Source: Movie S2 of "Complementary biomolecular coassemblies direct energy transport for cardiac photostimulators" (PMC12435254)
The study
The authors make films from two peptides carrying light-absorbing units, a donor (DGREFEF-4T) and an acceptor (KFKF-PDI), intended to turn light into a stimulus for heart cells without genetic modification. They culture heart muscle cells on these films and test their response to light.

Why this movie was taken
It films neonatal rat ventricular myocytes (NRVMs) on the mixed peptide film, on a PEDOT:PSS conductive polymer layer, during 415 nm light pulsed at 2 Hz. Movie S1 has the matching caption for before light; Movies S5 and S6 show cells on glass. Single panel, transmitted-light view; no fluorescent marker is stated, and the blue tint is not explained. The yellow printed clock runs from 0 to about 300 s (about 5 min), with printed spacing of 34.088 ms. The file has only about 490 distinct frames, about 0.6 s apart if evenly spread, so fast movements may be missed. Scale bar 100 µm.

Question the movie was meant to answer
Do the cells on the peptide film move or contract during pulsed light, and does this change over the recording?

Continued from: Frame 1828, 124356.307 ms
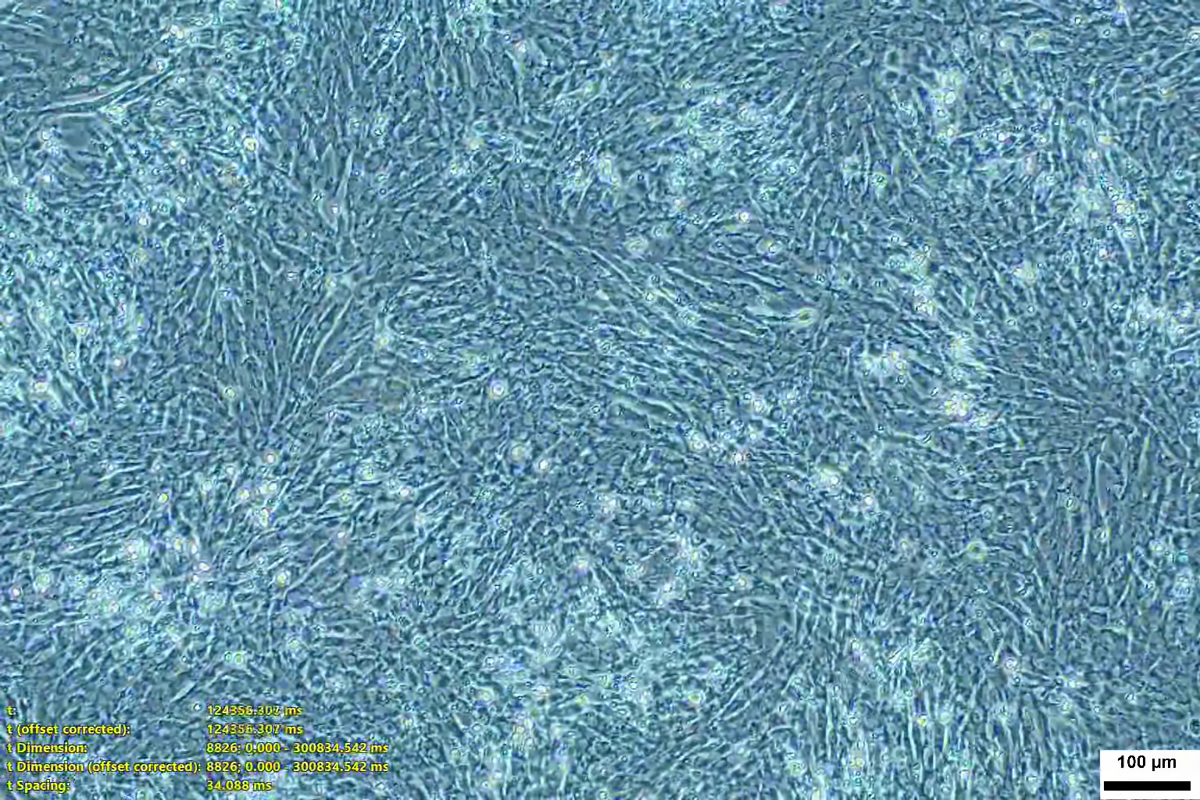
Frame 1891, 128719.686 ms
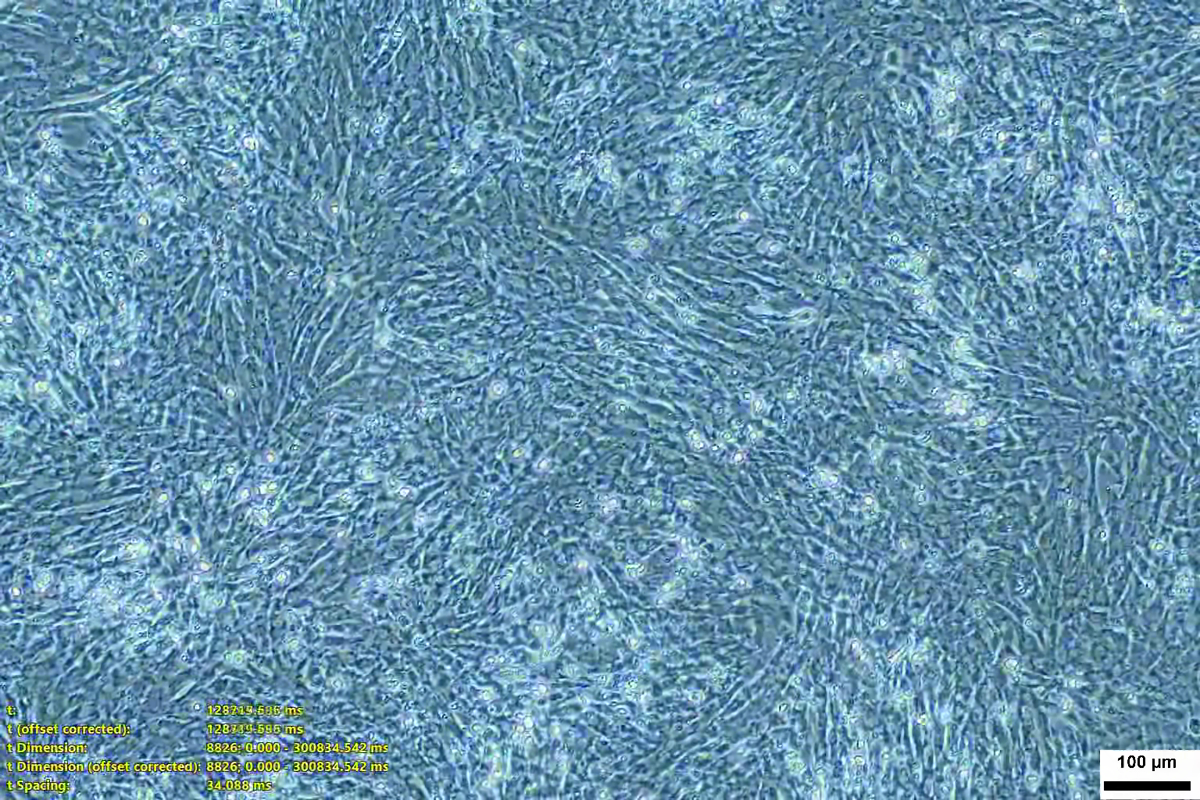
The myocyte sheet contracts near 124.4, 126 and 128.2 s and relaxes between, with shifts of up to about 0.9 µm in its most mobile patches. At 128.2 s light covers the whole field while the cells are displaced, and by 128.7 s both the light and most of the displacement have gone. One such coincidence does not show that the pulse caused the beat, since the beats before it came in unlit views and in cardiomyocytes generally shortening lags excitation by tens of milliseconds.

After roughly 250 pulses, if they ran from the start, the cells remain spread and attached, and they return toward their resting positions after every beat. That recovery shows that cross-bridges release and suggests that calcium is cleared each time. Repetition is therefore accompanied by stronger beats, but not by the steady shortening that calcium overload would bring.

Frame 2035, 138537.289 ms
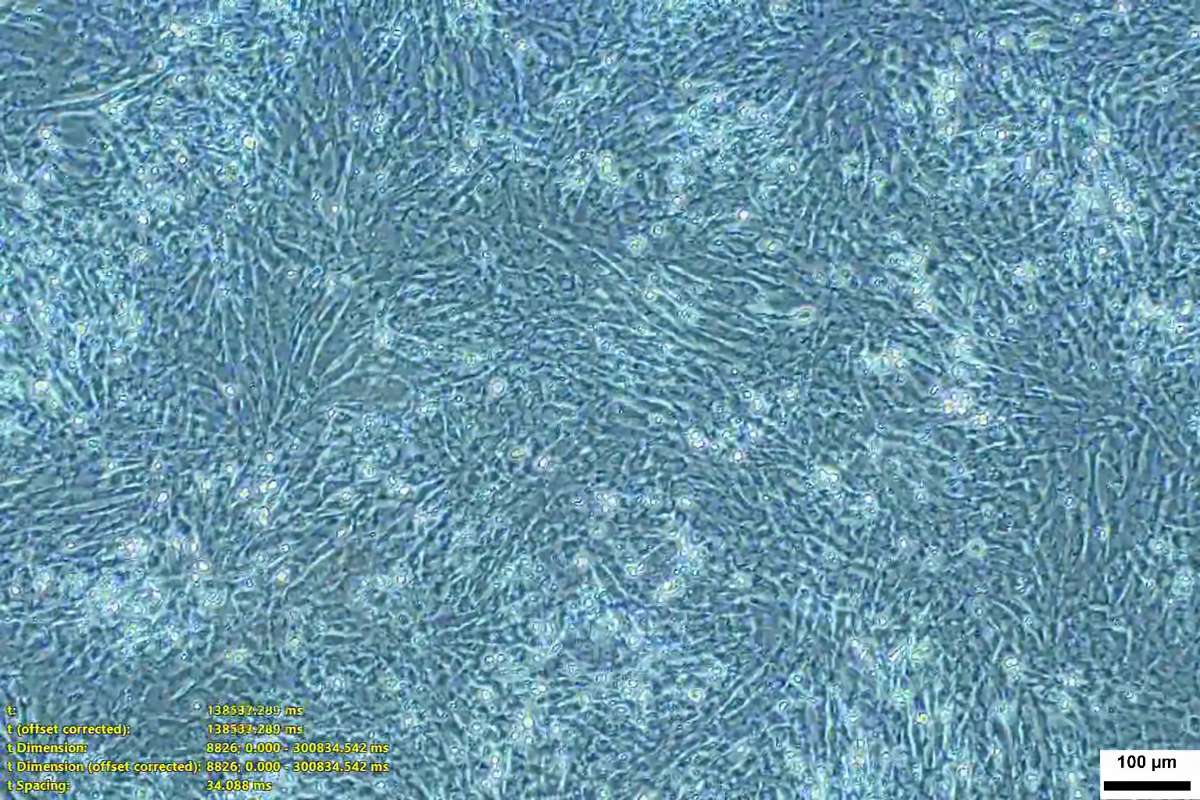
The myocyte sheet beats regularly, with displaced views every 1.6 to 1.9 s, near 129.8, 131.5, 133.6, 135.3, 136.9 and 138.5 s. The most mobile patches now move just over 1 µm, about four times the first movements of this beating. The beats also come a little closer together in these views than before, which means the true rate has shifted slightly, although the sampling cannot say whether up or down.

Partial capture needs considering. In paced myocytes generally, slow recovery from refractoriness can make cells answer only every second pulse, giving one beat per second. At this sampling, such a rhythm should repeat every 1.2 s, and one beat per pulse every 6 s. The spacing seen here matches neither, and rates near 0.6, 1.25 or 2.4 beats per second would fit. Light floods the field near 133.6 s during one beat, but the other beats fall in unlit views. The sheet therefore beats in a coordinated way without being timed by the pulses.

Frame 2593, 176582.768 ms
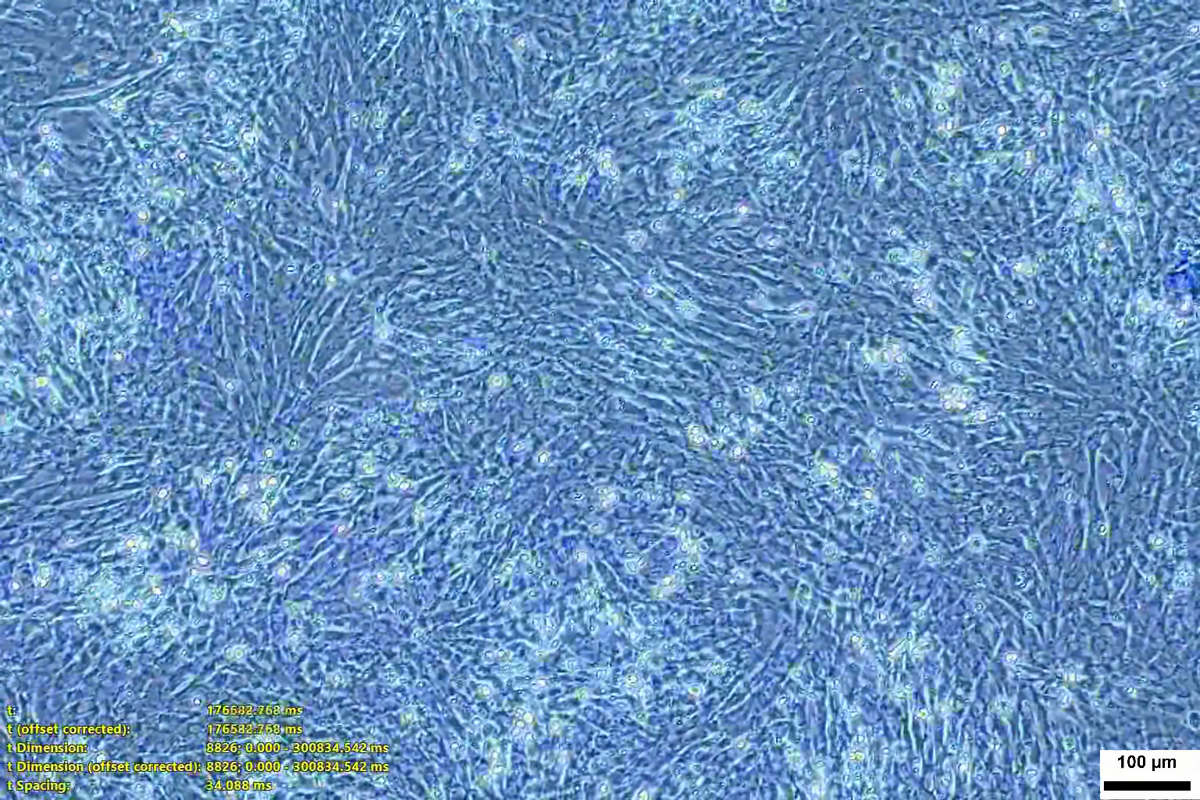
The myocyte sheet beats throughout these 38 s, and the contractions strengthen to about 1.4 µm in the most mobile patches by the end. Displaced views recur every 1.6 to 2.2 s, and the same patches move each time: some bundles are pulled one way while others are pulled toward or past them. This opposed pattern is what linked, differently aligned myocytes should produce when they shorten together.

Light fills the field near 139.6, 152.7, 170.7 and 176.6 s. The cells are displaced in the second and last of these and near rest in the other two, so the beat has no fixed place in the pulse cycle. The spacing between beats also wanders, as an intrinsic pacemaker's can, whereas a captured sheet should keep the stimulus rate.

The whole sheet also drifts by about 5 µm, but its patches do so together and the same slide was present before beating began. In cardiomyocytes generally, violet light can generate reactive oxygen species that make the sarcoplasmic reticulum leak calcium; severe overload would shorten or round cells. After perhaps 350 pulses the cells still relax between beats and stay spread.

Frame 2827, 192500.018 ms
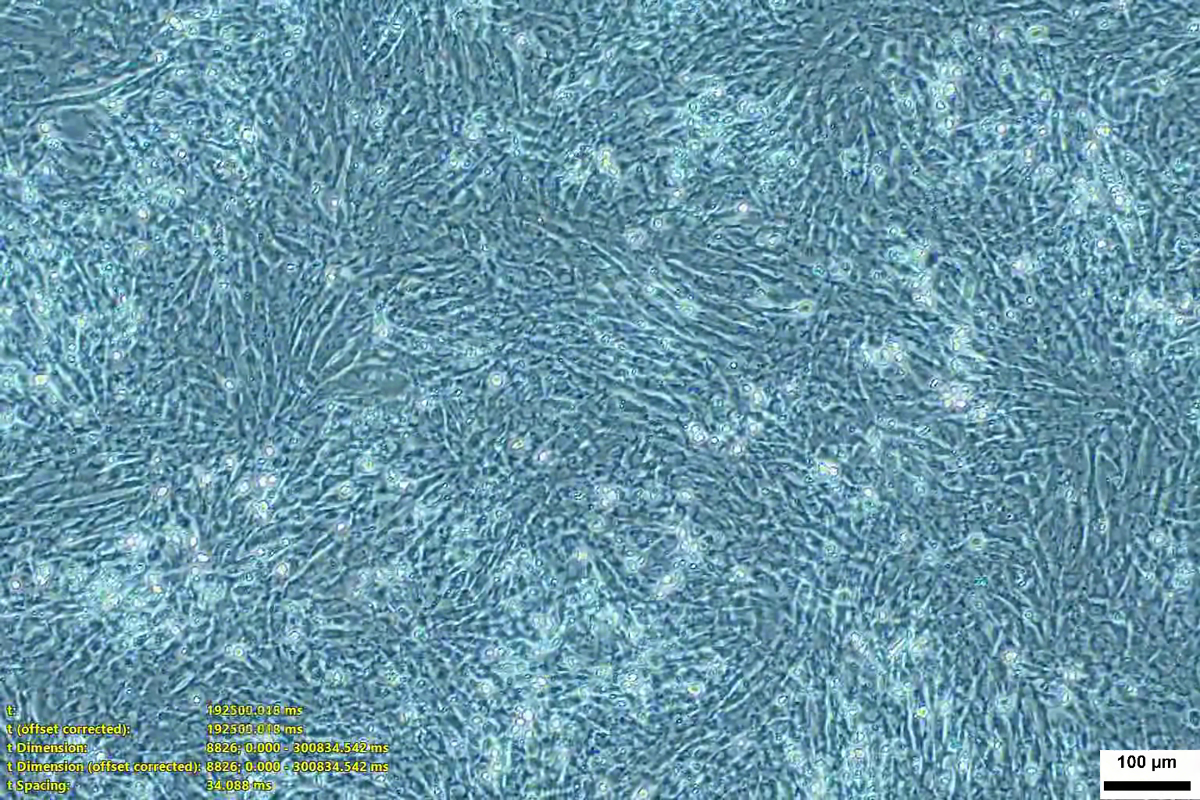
The myocyte sheet now beats at a steady strength. The most mobile patches shift by about 1.3 µm, much as in the last part of the preceding stretch, and about half of the sheet moves by more than 0.6 µm. The rise in contraction seen since its onset has therefore levelled off, as expected once all the cells that can join the beat have done so, or once calcium release per beat has reached a balance with reuptake.

Light covers the field near 176.6, 182.7 and 188.7 s, 6 s apart, so the 2 Hz train still runs. The cells are displaced in the first two lit views and relaxed in the third, while beats in between recur every 1.6 to 2.2 s. More than three minutes into the recording, the sheet is excitable and contracting, so poor excitability cannot explain the lack of one-to-one capture. The film's pulses may still be too weak to trigger a beat each time, or an established faster or stronger pacemaker may keep control.

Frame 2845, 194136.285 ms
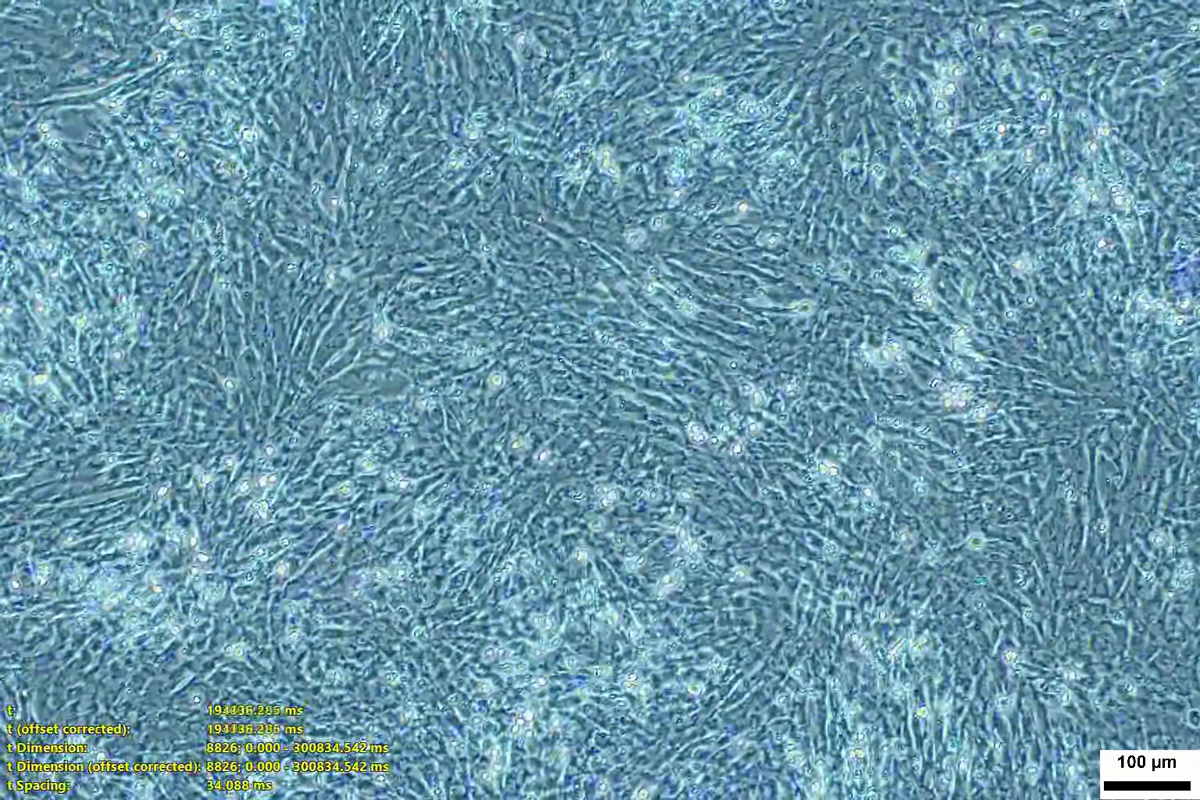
The myocyte sheet contracts once in these four views: cells across the field are displaced at 193.1 s, by about 1 µm in the most mobile patches, and are near rest at 192.5, 193.6 and 194.1 s. The change is complete between neighbouring views, so at least this beat shortened and largely relaxed within about a second, as a twitch should and a contracture should not.

Faint light tinges parts of the sheet during this stretch, but it is too weak and uneven to time a pulse and may be compression remnants. No clear lit view accompanies the beat, which again argues that contraction does not depend on a pulse caught at the same moment. A pulse between views could still have preceded it, so the trigger of a single beat cannot be settled here.

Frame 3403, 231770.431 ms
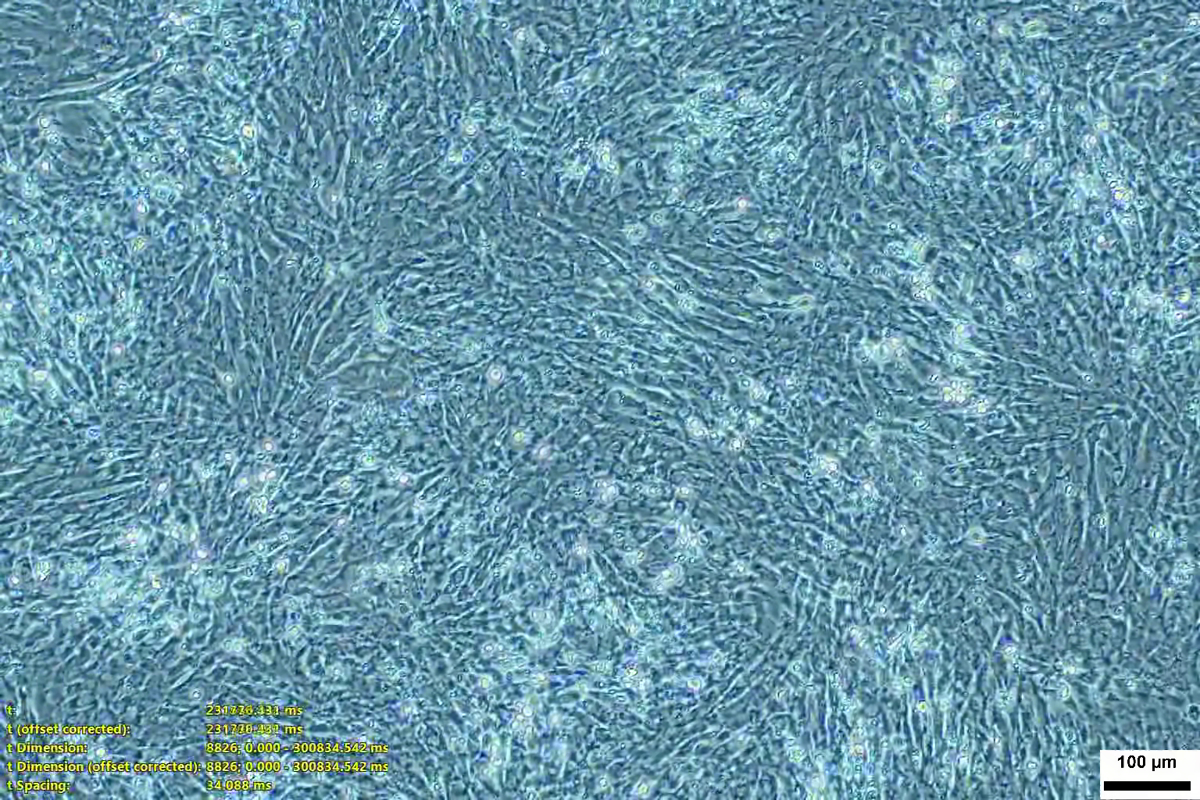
The myocyte sheet beats steadily for these 38 s, with a displaced view every 1.6 to 2.2 s and shifts of up to about 1.4 µm that scarcely change from start to end. The fan takes part unevenly: some of its cells move by little more than 0.2 µm and others near it by more than 1 µm, as expected where differently directed cells pull against one another.

Light fills the field near 200.7, 206.7, 212.7, 218.7, 224.7 and 230.7 s. The cells are relaxed in the first two and the last of these, and displaced to varying degrees in the other three. Strict pacing should catch them at the same stage each time, so the beat runs independently of the pulses. Its sampled rhythm slows and quickens slightly, consistent with roughly 0.45 to 0.6, 1.2 to 1.4 or 2.3 to 2.4 beats per second.

The whole sheet also drifts by nearly 6 µm, shared by all patches. This is dish or stage movement added to the beat, not growing tension, because the cells keep returning to the same spacing.

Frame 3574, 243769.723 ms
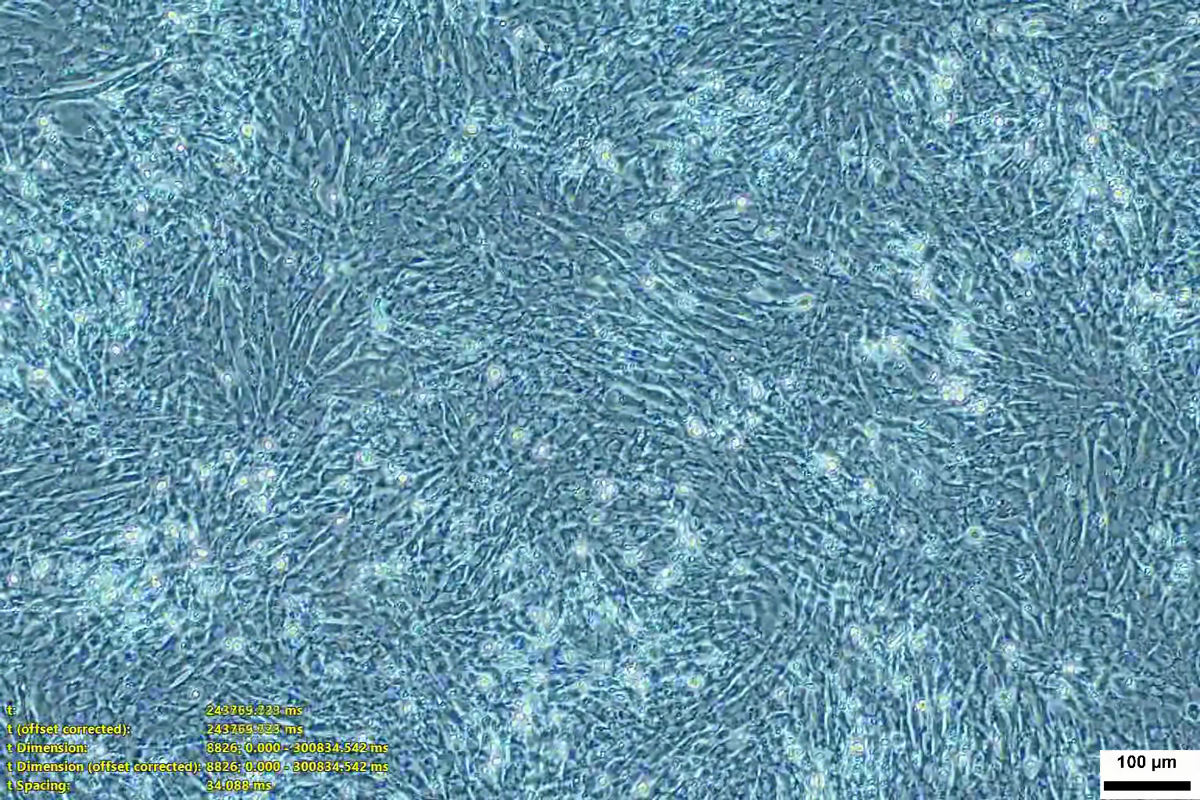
The myocyte sheet keeps beating at about the same strength, with displaced views close to 2.2 s apart near 231.8, 233.4, 235.6, 237.8, 240 and 242.2 s. The most mobile patches shift by about 1.4 µm and relax fully enough to repeat the same movement each time. Four minutes of pulses have therefore neither exhausted the contraction nor driven it into a lasting contracture.

Light fills the field near 236.7 and 242.7 s, and the cells are past their peak displacement in both of these views. Since the beats repeat about every 2.2 s and the light every 6 s as sampled, two similar coincidences can arise by chance. The spacing is also more even than before, so the pacemaker is probably steadier, whether that is an intrinsic focus of excitable cells or one biased by slow effects of illumination. The sheet as a whole drifts by less than 2 µm.

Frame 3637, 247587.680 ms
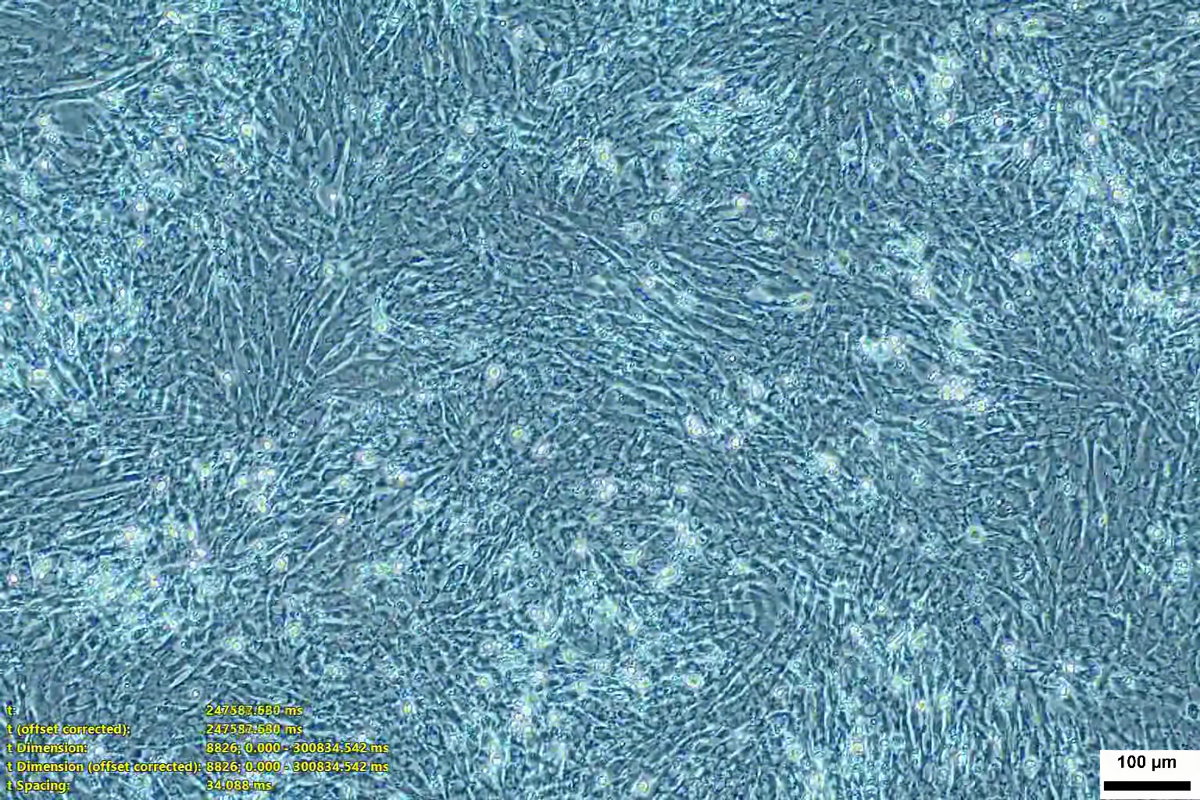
The myocyte sheet contracts near 244.9 and 247.6 s and lies close to rest between. The movement remains about 1.2 µm in the most mobile patches, but the gap between displaced views lengthens to 2.7 s from about 2.2 s before. Strength is kept while timing changes, so the change probably lies in the pacemaker or in how often the sheet is excited, not in the myofilaments. Because the sampling hides the true rate, the longer gap could mean either slowing or quickening.

No clear pulse light is seen, and none was due: the last lit view was near 242.7 s and the cycle repeats every 6 s. Weak patches near 245 to 246 s are probably compression remnants. The beats in these unlit views again show that contraction does not need a lit view to accompany it, although pulses between views probably continue.

